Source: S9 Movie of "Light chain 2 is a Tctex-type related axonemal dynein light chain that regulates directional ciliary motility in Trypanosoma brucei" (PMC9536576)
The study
The authors knock down or overexpress TbLC2, a Tctex-type dynein light chain, in procyclic-form T. brucei, and measure growth, swimming and beating of the cell's single cilium. In cells that are not knocked down for FLAM3, as here, the cilium is attached along the cell body. Ciliary bends in this species can travel from tip to base or from base to tip.

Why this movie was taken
It shows a typical WT/LC2 OE cell, that is, a wild-type background (strain 29-13) with doxycycline-induced overexpression of TbLC2 tagged with eGFP, to examine the effect of overexpression on motility. Single panel, phase-contrast, greyscale; the eGFP is not imaged. Recorded at 45 frames per second and played at the same rate; the printed clock runs from 0.000 to 9.812 s. Scale bar 10 µm. The objective for this movie is not stated, and no label marks the cilium or either cell end.

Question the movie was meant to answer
How does the cilium of a cell overexpressing TbLC2 beat, in wave direction and symmetry, and how does the cell move over about 10 s?

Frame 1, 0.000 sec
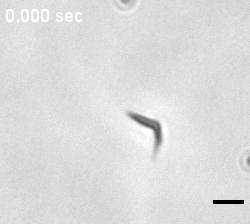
This *Trypanosoma brucei* cell swims with a single cilium whose axonemal dyneins slide doublet microtubules past each other. Because the cilium is attached along the cell, its bends also deform the body, which is stiffened by microtubules beneath the membrane. In procyclic cells studied elsewhere, the cilium emerges near the posterior end and runs to the anterior. Fairly symmetric tip-to-base waves drive the cell forward, cilium tip leading, whereas larger, asymmetric base-to-tip bends tend to reorient it. Tctex-type light chains belong to the dynein complex rather than its motor domain, so excess TbLC2-eGFP might change how motors are assembled or regulated, or be tolerated. The movie tests this through wave direction, symmetry and net travel.

The cell is now strongly bent, its body turning by roughly 70° near mid-length into two arms of about 10 µm each. Active ciliary bending probably produces this shape, although one frame cannot separate a travelling bend from a held posture. The lower end thins and fades, as expected of an anterior end with its ciliary tip, but it may simply be leaving focus. The cilium is not resolved from the body, so polarity and wave direction remain open.

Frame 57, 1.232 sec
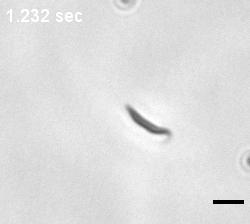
The cilium is sending bends from the body toward its free end, reshaping the cell without yet driving it far. For about 0.85 s a bend is held near mid-body, 10–12 µm from the thick end, while weaker bends of the same sense run out along the slender arm, as at 0.13–0.29 s. From about 0.9 s the held bend itself moves: it sharpens, reaches the slender end by 1.1 s, and a second bend follows, leaving the small hook seen at 1.23 s. The bends advance over successive 22 ms frames at roughly 30 µm/s, which shows base-to-tip travel if the slender end is the anterior. Its taper and easy bending support that.

In other work, procyclic cells with this reversed beat often hold the proximal part of the cilium in a curve while waves start near mid-cilium and run to the tip; the beat is slower than the forward one and gives tumbling or slow backward swimming (PMC6737910). The thick half swings by up to about 40°, but its end finishes only about 2 µm away, so bending mostly turns the cell. Rolling could alter apparent curvature, and any effect of excess TbLC2 remains open.

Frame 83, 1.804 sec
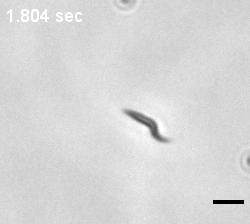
The cilium keeps sending bends out to its tip, while the body makes little headway. Each bend forms about 14–16 µm from the presumed posterior end and runs off the tip: three of the hook's sense between 1.12 and 1.58 s, then counter-bends from 1.50 s and again from 1.72 s. Successive 22 ms frames follow each one, at roughly 20–45 µm/s, so base-to-tip travel continues. Successive bends of one sense are 0.13–0.18 s apart, slower than the forward beat of 15–20 per second reported for this species (PMC6737910).

Behind these waves a separate bend of the hook's sense builds near mid-body from about 1.55 s and stays about 11 µm from the posterior end. By 1.80 s it and the counter-bend ahead of it give the anterior half its S shape. The thicker half stays nearly straight and swings by about 25°, while its end shifts only about 2 µm; the stiff body probably follows as the cilium's force rotates it.

Between about 1.3 and 1.6 s, a bright slit divides the anterior half, perhaps separating the cilium from the body as the cell rolls; changing focus could also produce it, so it does not show detachment.

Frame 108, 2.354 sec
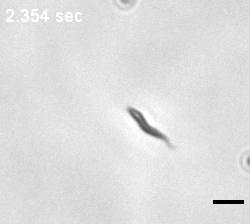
The cilium is bending both its free end and the body, and its waves still run from base to tip. Beyond the slender end a thin, faint filament extends about 4–6 µm, most clearly at 1.98 s. It is probably the free ciliary tip, which strengthens that end as anterior. With no body to bend, it flexes sharply, hooking to one side at 1.98 and 2.18 s and turning the other way by 2.27 s. Each hook is the end of a travelling bend: one that starts about 15 µm from the posterior end at 2.09 s reaches the tip by 2.27 s, with an opposite bend following from 2.18 s, at roughly 35–40 µm/s. Bends of one sense follow each other about every 0.2 s.

The thicker half no longer stays straight: it joins a smooth arch around 2.07–2.18 s. By 2.35 s a new bend of the tip hook's sense lies near mid-body, behind the outgoing waves. The posterior half swings by about 30°, but its end moves only about 2 µm. A bright slit in that half comes and goes, consistent with rolling or focus rather than detachment. Excess TbLC2 clearly has not stopped the cilium bending.

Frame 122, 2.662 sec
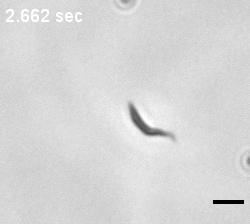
The cilium keeps sending waves off its tip, while a bend at mid-body persists and deepens. From about 2.46 s a bend of the opposite sense forms about 15 µm from the posterior end, sharpens as it moves outward, and by 2.59–2.62 s has become a hook near the tip. Consecutive 22 ms frames join these stages, so this is again base-to-tip travel: the hook at 2.62 s is the outgoing bend, not one that has died away or reversed.

The mid-body bend grows from about 20–30° to nearly 60°, and its centre shifts about 2 µm tipward, from roughly 10 to 12 µm from the posterior end. Its curvature spreads into the posterior half, which had first straightened. It changes far more slowly than the tip waves, so a slow, one-sided curvature is probably superimposed on the beat, though rolling could contribute. The cell gains no clear headway; the posterior half turns by nearly 20° and its end shifts under 2 µm, so the effort mainly reshapes and turns it.

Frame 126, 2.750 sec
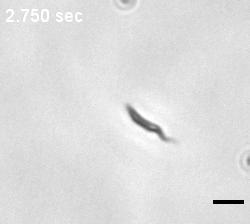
The cilium finishes one wave at its tip and starts the next behind it, while the mid-body bend relaxes. Through 2.71 s the free tip keeps the hook seen before. One 22 ms frame later a bend of that sense lies farther back, about 14 µm from the posterior end, with an opposite bend ahead of it and only a faint trace of the old hook at the very tip. The new bend probably grew from the slight shoulder already present there. The alternative, that the hook jumped back several micrometres in one frame, would need 200 µm/s or more, several times faster than the bends followed so far, so this step does not support tip-to-base travel.

The mid-body bend opens by most of its angle within 0.1 s, so the slow curvature is not a fixed set of the body. The posterior half turns by about 15°, but its end moves only about 1.5 µm, mostly sideways; the cell straightens rather than advances. A bright slit beside the new bend again suggests rolling or focus change, not detachment.

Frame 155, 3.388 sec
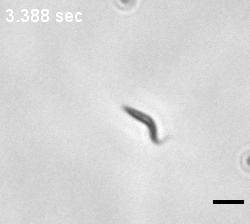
The cilium keeps running base-to-tip waves, while the slow curvature at mid-body grows on the opposite side from before. Bends of both senses form about 14–16 µm from the posterior end and run off the tip, at 2.86–3.06 s for one sense and 3.01–3.12 s for the other, at roughly 30–50 µm/s. The free tip therefore flips from side to side. A further bend forms at 3.23 s, sharpens for about 0.1 s with little movement, and is the outward tip hook seen at 3.39 s.

Around 2.97 s the cell is almost straight; then a bend near mid-body strengthens, and by 3.39 s it turns the body by about 50°. It stays 11–12 µm from the posterior end, so it is not one of the travelling waves. Its reversed side probably means that dyneins on opposing sides of the axoneme dominate in turn, although rolling could reverse the apparent curvature, and the slit in the anterior half fades after 2.97 s.

The posterior half swings by roughly 20°, its end shifting only about 1 µm. The cell is folding and turning, with at most a slight backward drift.

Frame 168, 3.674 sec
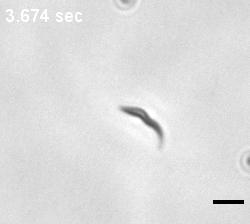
The cilium is sending alternating bends out along the anterior half, while the slow body bend shifts the other way. The outward tip hook of 3.39 s leaves the tip by about 3.5 s; another forms about 16 µm from the posterior end at 3.50 s and reaches the tip by 3.59 s, and an inward bend follows it out. The tip accordingly turns inward at 3.52 s, outward by 3.56–3.59 s and inward again at 3.63 s, one beat in a little over 0.1 s. Consecutive 22 ms frames join these steps, so the waves run base to tip.

The body bend seen at 3.39 s slides about 3 µm toward the posterior end, to roughly 8 µm from it, and keeps one sense throughout. A shallow counter-bend then appears ahead of it at mid-body. This slow curvature is distinct from the faster waves: it lasts through several of them and moves in the opposite direction.

The slit returning beside the posterior bend may be cilium and body separating in projection as the cell rolls. The posterior half rocks by about 15°, but its end shifts only about 1 µm, so beating still yields little headway.

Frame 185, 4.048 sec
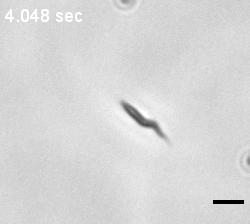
The cilium beats unusually slowly here, while the body's posterior bend flattens, so the cell straightens rather than travels. By 3.81 s the anterior half has almost unbent. It then bends inward again by 3.87 s, sharpens through 3.98 s, and by 4.05 s the tip has swung outward ahead of that bend.

No bend clearly runs to the tip in this stretch. The mid-body counter-bend stays about 10 µm from the posterior end throughout, and the anterior bend stays near 14 µm, shifting perhaps 1 µm tipward as it grows. The shapes change gradually from one 22 ms frame to the next, including the near-identical ones at 3.87 and 3.92 s, so the beat has slowed and no whole beat was missed. Bends may stall against the thicker body, or a slow, nearly stationary curvature may dominate while wave generation pauses.

The posterior half turns by about 25–30°, yet its end moves only about 2 µm. The slit there narrows, consistent with a slight roll.

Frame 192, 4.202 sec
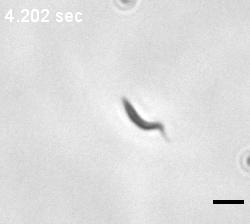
The cilium runs clear bends from base to tip in the anterior half, while a deep opposite bend builds behind them. The anterior bend sharpens from 4.05 to 4.09 s as it shifts about 2 µm toward the tip. By 4.14 s that region has largely unbent and a hook of the same sense lies about 4 µm farther out; the frames between join them as one bend travelling at roughly 60 µm/s. As the hook fades, another bend grows near the first one's starting place and also moves tipward by 4.20 s. One beat therefore lasts about 0.11 s here, faster than the slow stretch before it.

The mid-body bend deepens to about 60° while its centre shifts only about 2 µm tipward, supporting a slow bias beneath the faster beat. The posterior half swings by 15–20° and its end shifts only about 1.5 µm, so the cell is reorienting. Its slit fades, so rolling may contribute.

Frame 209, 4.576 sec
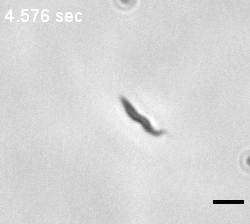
The cilium has released the deep mid-body bend, partly as a wave to its tip, and now shapes the body into shallow bends of alternating sense, closer to a symmetric waveform. Between 4.20 and 4.27 s the large bend opens and its strongest curvature moves about 4 µm tipward, while the bend ahead of it runs out to the tip. The outgoing bend lingers near the tip and leaves by about 4.45 s; the next one of its sense forms about 15 µm from the posterior end at 4.49 s and moves outward. Each is followed across 22 ms frames, so the waves still run base to tip, at roughly 20–35 µm/s for these two.

From 4.44 s a counter-bend appears at mid-body and stays about 11–12 µm from the posterior end as the tip flips outward and back. It is probably a new slow curvature rather than a travelling wave. A shallow posterior bend of the older sense remains, so the slow bias has probably weakened rather than vanished.

The posterior end moves about 1 µm backward, which straightening alone could explain. The slit in the anterior half appears and then closes, consistent with slight rolling.

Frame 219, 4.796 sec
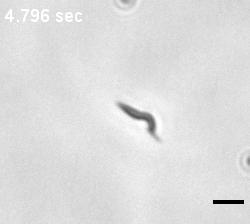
The cilium now folds the cell with one large, slow, one-sided bend instead of passing a train of strong waves along it. The mid-body counter-bend grows smoothly to over 70°, while the tip curls tightly at 4.62 s and then simply opens until it is nearly straight, with only a slight kink where it leaves the body. The bend stays near 12 µm from the posterior end, its centre drifting tipward by less than 1 µm, so it grows nearly in place.

The change is gradual across consecutive 22 ms frames, with no second tip curl, so beating here is slower than the 0.11 s cycle seen at 4.05–4.20 s; the period is not constant. Probably one set of dyneins stays dominant for longer.

The posterior half turns by roughly 25° against the anterior half, as expected when viscous torques must balance. Its end shifts about 2 µm, mostly sideways: the cell folds without advancing.

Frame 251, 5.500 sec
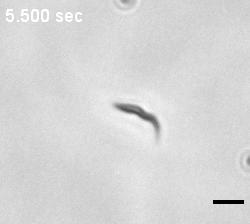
The cilium releases the large fold and resumes waves to its tip, while part of the fold persists and slides backward along the body. Around 4.86–5.02 s a bend of the fold's sense runs out along the anterior half and curls the tip; a counter-bend follows from about 15 µm from the posterior end at 4.99 s to the tip by 5.21 s, kicking it to the opposite side. Consecutive frames follow both, so wave direction is base to tip, at roughly 30 µm/s.

Meanwhile the mid-body bend opens only partly and slides from about 12 to 8.5 µm from the posterior end over 0.4 s, much more slowly than the waves and in the opposite direction. By 5.26–5.50 s it is shallow, and a second bend of its sense has grown in the anterior half, about 14 µm from the posterior end, with only a slight dip between them; that bend sharpens in place to roughly 55°. Two same-side bends suggest an asymmetric beat, probably unequal activity of opposing dyneins, although rolling, hinted at by the slit in the posterior half, could contribute.

The posterior half swings by about 25°, yet its end finishes within about 1.5 µm of where it began.

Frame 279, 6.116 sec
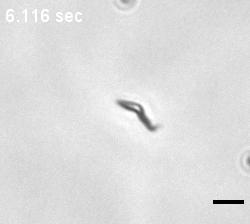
The cilium sends one large anterior bend to its tip, then adopts a different waveform: a posterior bend that stays put, with opposite bends running out ahead of it. The anterior bend sharpens to roughly 70–80° by 5.61 s, then moves tipward from about 15 to 17.5 µm from the posterior end as it opens, when a counter-bend lies behind it at 11 µm; by 5.81 s the cell is almost straight. The shallow posterior bend then deepens to about 40°, staying 7–8 µm from the posterior end. Ahead of it, the counter-bend at 6.01 s moves outward through successive frames to become a same-sense tip hook about 4 µm farther out by 6.12 s. That is base-to-tip travel.

In the posterior half, the slit opens widely from 5.92 s, bordered on the outside of the bend by a thin, even strand. That strand is probably the cilium, seen beside the body after a roll; it rejoins the body at both ends, so detachment is not shown. The posterior end shifts only about 1.5 µm, mostly sideways, so there is still no forward progress.

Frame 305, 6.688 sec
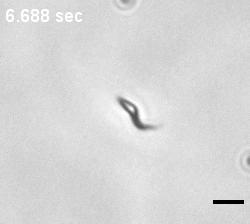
The cilium keeps sending bends from mid-body to its tip while the posterior bend is held, so the cell pivots more than it swims. Each wave starts 3–4 µm ahead of the posterior bend and on the opposite side, passes along the anterior half, and ends as a tip hook, as at 6.12, 6.40 and 6.60 s. Before the next one starts, the anterior half is nearly straight. Consecutive frames follow each bend outward at roughly 30 µm/s, so the direction is base to tip and the rhythm of about 0.2 s is real rather than several beats merged. Bends to the other side also run out, but only over the last few micrometres, which suggests an asymmetric beat. In other work, reversed waves likewise start near mid-cilium while the proximal part stays locked in a curve (PMC6737910).

The slit and its outer strand persist throughout, so the posterior half probably holds its roll angle, and rolling alone is unlikely to explain the recurring anterior bends. That half turns by about 20°, while its end shifts only about 1.5 µm, mostly sideways; the whole cell drifts backward by about 1 µm.

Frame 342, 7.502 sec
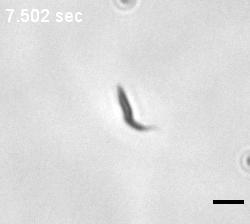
The cilium keeps driving base-to-tip bends along the anterior half, mainly to one side, while the cell slowly rolls and backs away. Bends form 10–12 µm from the posterior end and run toward the tip, at 6.73–7.02 s and again at 7.04–7.26 s, and smaller opposite bends pass out through the tip between them. The anterior half therefore alternates between deep bends, as at 6.95 and 7.50 s, and shallower ones while the tip flips between sides, which supports an asymmetric beat.

The slit in the posterior half narrows from 7.08 s and closes by 7.50 s, as expected if the cilium comes to lie over the body. The posterior bend flattens with it, so part of that bend was probably the cilium's outline seen from the side.

The posterior half turns by 30° or more and its end shifts about 4 µm, the largest move so far. Rotation and straightening explain much of it, but the cell's centre also moves nearly 2 µm, mostly posterior end first: this is slow backward movement, as reversed beating would give.

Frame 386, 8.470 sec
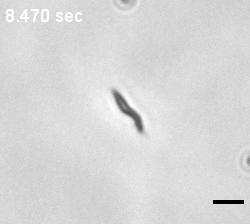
The cilium holds one-sided anterior bending until about 8.0 s, releases it toward the tip, and then folds the anterior half sharply the opposite way. From 7.50 to 7.99 s that half keeps bending to the same side, about 12–14 µm from the posterior end, while only the tip beats, hooking inward at 7.83 s and straightening between hooks. The frames in between show the bend never reversing, so it is a held asymmetric curve and not a repeated phase of a larger beat.

From about 8.1 s the bend moves outward, from 14 to 18 µm by 8.2 s, which is base-to-tip travel. Behind it, at 8.16–8.27 s, an opposite bend appears about 14 µm from the posterior end and folds the anterior part over. At 8.32 s the cell is short and blunt at its anterior end, so the tip probably points out of focus; it then curls under. By 8.47 s a shallow bend of the old sense lies farther back, about 8–9 µm from the posterior end, with the opposite bend ahead of it. The slit reappears from about 8.3 s, so rolling could have reversed the apparent side, which weakens the case for a fixed asymmetry.

The posterior half turns about 15° and its end shifts under 3 µm, mostly sideways; the cell no longer drifts backward.

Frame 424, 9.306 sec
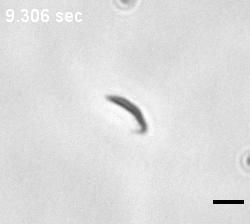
The cilium keeps the anterior half bent to the side it adopted before 8.47 s, and that curvature gradually involves more of the body. The bend sharpens to roughly 80–90° at 8.76 s, about 13 µm from the posterior end, then opens while sliding back to about 10–11 µm. By 9.17 s the posterior half has begun to curve too, and by 9.31 s the body forms one smooth arch. This slow backward spread, under 20 µm/s, could be the stiff body yielding to a sustained bias rather than a travelling beat.

The free tip beats slowly on top of this held curvature: outward until about 8.9 s, hooked inward from 8.93 to 9.09 s, outward at 9.11–9.20 s and inward again from 9.22 s, a cycle of roughly 0.3 s. The outward bend at 9.13–9.20 s still moves tipward, but the inward hooks are mostly held near the tip, the last one beginning to shift back by 9.31 s. Clear base-to-tip waves have therefore become scarce. The side is opposite to that held before 8.0 s, so the asymmetry is not fixed to one side in projection; rolling or a switch in dominant dyneins could explain it.

The posterior half turns by about 35–45°, while its end shifts about 3 µm, largely sideways: reorientation without clear net travel.

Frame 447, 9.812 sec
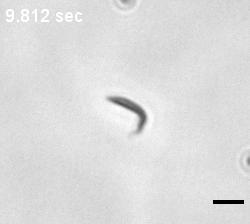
The cilium now sends at least one bend from tip toward base, and the body folds toward the same side as before without advancing. The inward tip hook of 9.31 s moves back along the anterior half through successive 22 ms frames, from about 17.5 to 12 µm from the posterior end by 9.42 s, roughly 50 µm/s, and merges with the slow bend at mid-body. This is the clearest tip-to-base passage in the movie, although merging with the held bend could exaggerate its travel. Direction then stays mixed: counter-bends run out to the tip at 9.42–9.50 and 9.61–9.68 s, whereas an inward hook from 9.70 s creeps back by 1–2 µm. The body bend sharpens to about 80° by 9.81 s, probably the same slow bias beneath the faster beat.

The posterior half rocks by about 20°, and its end finishes within 1 µm of its start. Overall, this cell beats vigorously, mostly with base-to-tip waves in the anterior half until about 9 s, and rocks while moving backward rather than swimming tip first. Excess TbLC2 has not abolished beating; without a control cell here, this behaviour cannot be attributed to it.

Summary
Axonemal dyneins bend this cell's single cilium. Because the cilium is attached along the body, its bends also fold the body, most freely in the slender anterior half, beyond which a free ciliary tip shows. For most of the movie, bends form 10–16 µm from the posterior end and run out to the tip at roughly 20–60 µm/s. This is the reversed, base-to-tip beat. Its rate varies: most activity is at about 3–6 beats per second, one run at 4.05–4.20 s repeats in about 0.11 s, and the beat slows at 3.7–4.0 s and 4.62–4.80 s. Behind the waves, a slow curvature near mid-body grows, shifts and changes side. From about 5.9 to 7.4 s a slit runs beside the posterior half, probably exposing the cilium as the cell rolls. One-sided anterior bending lasts until about 8.0 s, then reverses side at 8.16–8.27 s. After about 8.9 s clear base-to-tip waves become scarce, and at 9.31–9.42 s one bend passes from the tip back to mid-body.

Small shifts add up to about 8 µm of travel, posterior end leading. Most of it occurs before 7.5 s; afterwards the cell's centre hardly moves. The posterior half rocks through about 70° in all but ends within about 12° of its starting direction.

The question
Largely answered for this cell. Wave direction is mainly base to tip, shown by following single bends over consecutive 22 ms frames, as at 0.9–1.3, 2.1–2.3, 4.05–4.20 and 6.0–6.8 s; tip-to-base travel is clear only near 9.3–9.4 s. The beat is often asymmetric in projection (4.62–4.80, 7.50–7.99 and 8.5–9.8 s), with alternating bends between, although rolling complicates its sidedness. The cell creeps backward at under 1 µm/s with large rocking.

Excess TbLC2 does not abolish beating here. An uninduced cell from the same study, held in an optical trap near the glass, beats tip to base at about 11 per second, but it is not a matched, freely moving control. Reversed beating also occurs in a minority of ordinary cells in other work, so one cell cannot show that overexpression causes it.

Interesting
1. The cell creeps backward while its waves run base to tip, and the creep stops by about 7.5 s, before clear waves become scarce. In other procyclic cells the reversed beat is slow, about 3–5 per second, and gives tumbling or slow backward swimming (PMC6737910), which fits. Confidence is high for direction and displacement, moderate for the causal link: the nearby particles stay put, but could be stuck to the glass, so flow is not excluded. Tracking free beads and the share of time spent in each beat direction, with and without induction, would test this.

2. A slow curvature persists at mid-body beneath the faster anterior waves. Other tumbling procyclic cells show the same split: the proximal cilium locks the cell in a curve while waves start near mid-cilium (PMC6737910). Here the curve drifts toward the posterior at times and changes side. Unequal activity of opposing dyneins, rolling or passive body stiffness could produce this. Confidence is moderate for the curvature, low for its cause. High-speed three-dimensional imaging with a marked cilium would separate these.

3. The posterior slit opens into a wide loop by 6.688 s. It probably shows an attached cilium seen side-on, but a locally loosened attachment or a second cilium in a dividing cell is possible. Confidence is low to moderate. Imaging paraflagellar-rod and attachment-zone markers during rolling would test this.

